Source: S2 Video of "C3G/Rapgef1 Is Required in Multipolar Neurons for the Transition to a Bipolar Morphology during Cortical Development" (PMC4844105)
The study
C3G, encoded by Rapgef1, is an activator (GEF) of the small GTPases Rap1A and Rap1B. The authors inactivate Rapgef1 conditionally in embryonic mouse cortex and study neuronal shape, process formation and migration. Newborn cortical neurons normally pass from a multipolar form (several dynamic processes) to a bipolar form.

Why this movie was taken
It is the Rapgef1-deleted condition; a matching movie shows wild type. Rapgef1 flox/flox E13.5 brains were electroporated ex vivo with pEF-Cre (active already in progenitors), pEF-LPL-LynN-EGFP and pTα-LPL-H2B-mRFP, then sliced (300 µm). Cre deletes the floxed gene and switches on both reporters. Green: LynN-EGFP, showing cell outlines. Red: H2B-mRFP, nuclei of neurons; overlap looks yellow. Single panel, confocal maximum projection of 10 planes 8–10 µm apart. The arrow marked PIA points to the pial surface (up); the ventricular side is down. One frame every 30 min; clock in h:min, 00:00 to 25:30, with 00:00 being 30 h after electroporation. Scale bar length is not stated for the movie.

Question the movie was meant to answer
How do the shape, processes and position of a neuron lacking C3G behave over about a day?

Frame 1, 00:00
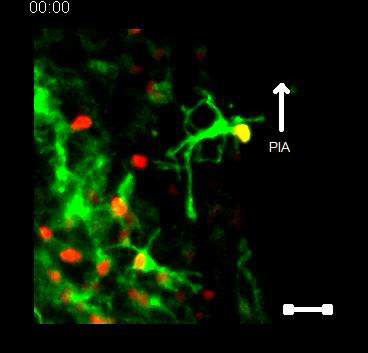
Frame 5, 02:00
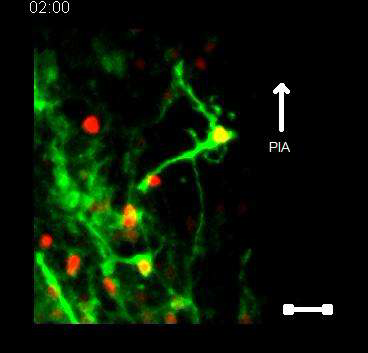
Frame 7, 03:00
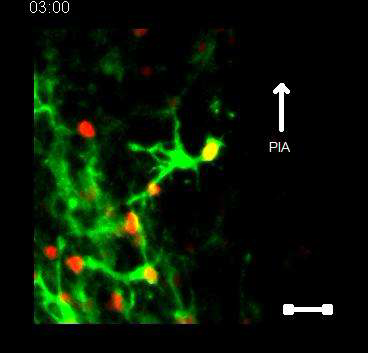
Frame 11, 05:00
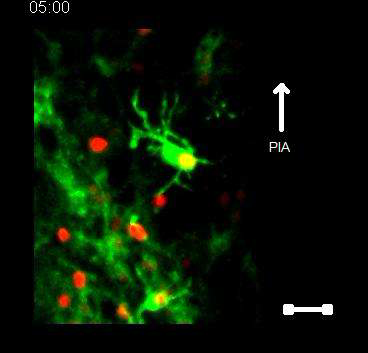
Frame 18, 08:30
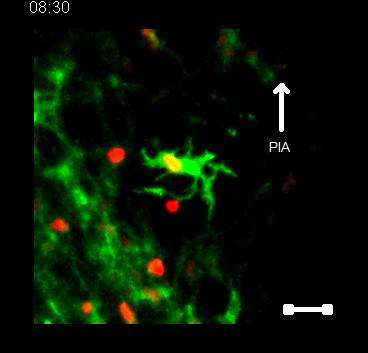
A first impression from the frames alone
The neuron shuttles tangentially past the same neighbour and part of the way back. Seen: by eye, the nucleus starts about two scale-bar lengths to one side of the near neighbour, lies about half a bar beyond it on the other side by 15:30, and returns to about one bar on the original side by 25:30. The deeper reference gives a similar outward path and a partial return. Its radial range against the near neighbour stays under about one bar. Uncorrected images understate the first leg because the tissue slides the opposite way. So the cell is a mobile neuron confined to the tangential direction and reversing, more than a stalled one. Multipolar cells are known to wander, so the size and radial confinement are what deserve comparison.

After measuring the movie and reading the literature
Mutant neuron wanders sideways, then turns back
Over a day, one brain neuron lacking C3G crawls sideways past its neighbours and later comes partly or wholly back, depending on the landmark, without a sustained climb; smaller out-and-back wandering was also seen in one normal neuron, and sideways movement is already known for neurons at this stage.

What could not be tested comes first: three-dimensional registration and a comparison of many mutant and wild-type cells. Everything below rests on one main neuron and one cell in each of three other movies, so no effect of C3G loss is established.

The neuron does what the reader described. Its nucleus starts 2.1 bars to one side of the near neighbour, crosses it by 8 h, lies 0.6 bar beyond at 15:30 and ends 1.0 bar back on the first side. The outward leg is cell movement: 2.1-2.3 bars against 3 of 3 nuclei, while the tissue slides the other way. The late jump, 0.8-0.9 bar between 22:00 and 23:30, agrees for 4 of 4 nuclei. The view change at 16:00 adds 0.15 bar or less.

Several measurements go against the wider reading. The return is partial against two nuclei, complete against a third, and absent over the second half against a fourth. Two references shift by about a bar or more themselves. Radial confinement holds against the near neighbour (0.8 bar) but not the deep nucleus (1.6 bars). A second labelled neuron in the field moved only 0.3-0.4 bar tangentially over 6.5 h, while the main cell moved 1.8-2.0.

The other movies make the wandering ordinary. The S1 wild-type neuron goes 25 um sideways and returns, then climbs 52 um. The S4 mutant neuron also goes out and back over 24 um, but ranges 27 um radially, so it is not confined. The S3 wild-type cell climbs about 50 um with little sideways movement. What separates the main cell from the 2 of 2 wild-type cells is the missing climb.

The return has a visible antecedent. From 17:00 a process grows rightwards and branches; the nucleus slides into it at 21:30-23:30. That the process pulls the nucleus is inferred. Fig 7A does not show this stage: its 20h panel matches the movie at 18:00 by eye. The paper counts cell shapes and confirms protein loss (S8), but no displacement was found in the passages read.

Erratic sideways, upward and downward movement is the known habit of multipolar neurons, and inhibiting Rap1, the target of C3G, is already stated to increase sideways and downward movements. This is a single-cell example of a known kind.

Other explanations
(1) Reference migration or tissue deformation explains the whole effect: about 10%. Against: agreement of 3 of 3 and 4 of 4 references on the two large steps, and E stays within 0.37 bar of all three references while M moves 1.8-2.0. It does explain the disagreement about how far the cell returns. The references carry the Cre-dependent nuclear label, so they are probably mutant neurons themselves.
(2) Tangential confinement specific to loss of C3G: about 5%. Against: radial range 1.56 bars relative to D; the S4 mutant cell ranges 24 um tangentially and 27 um radially (one reference); S1 wild type also reverses. For: no sustained climb here, while 2 of 2 wild-type cells climb about 50 um.
(3) Tangentially migrating interneuron: about 5%. Late branched leading process fits; multipolar for about 17 h does not clearly fit; no lineage marker.
(4) Splice or view change at 16:00: rejected, relative positions carry across.
(5) Depth or rotation within the projection: about 5%, not testable.

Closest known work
Nearest: PMC6786859 (eLife 2019, opened) states that inhibiting Reelin, Rap1 or N-cadherin disturbs multipolar orientation and increases sideways and downward movements, citing Jossin and Cooper 2011 (not opened). Same pathway and kind of movement; differs in the manipulation. What is left as new is only a measured track of one C3G-deleted cell and its late tangential process.
PMC4231986 (review, opened): multipolar cells move erratically sideways, up and down with frequent reversals at 2-4 um/h; C3G mutants arrest multipolar. Same behaviour; no C3G-null track in the passages read.
PMC4164783 (opened): RapGEF2 knockdown neurons extend processes randomly and form no radial leading process; different Rap1 GEF.
PMC4389351 (opened): in normal multipolar neurons a dominant process extends tangentially and becomes the axon; here the nucleus follows the process.

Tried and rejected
First nearest-peak tracker lost D, L, T and M; replaced by waypoint-guided tracking checked on overlays. A three-point affine registration gave -2.4 bars out and return to -1.5; not decisive with three deforming references. S1 median drift came out exactly zero; most long reference tracks moved 5 um or less, a few up to about 10 um. S3 not drift-corrected. S4 has repeated frames (53 unique of 121); first read by eye, then tracked against a single neighbour, which replaced my first reading that S4 showed no shuttle. Matching of the Fig 7A panel to frame 37 is by eye.

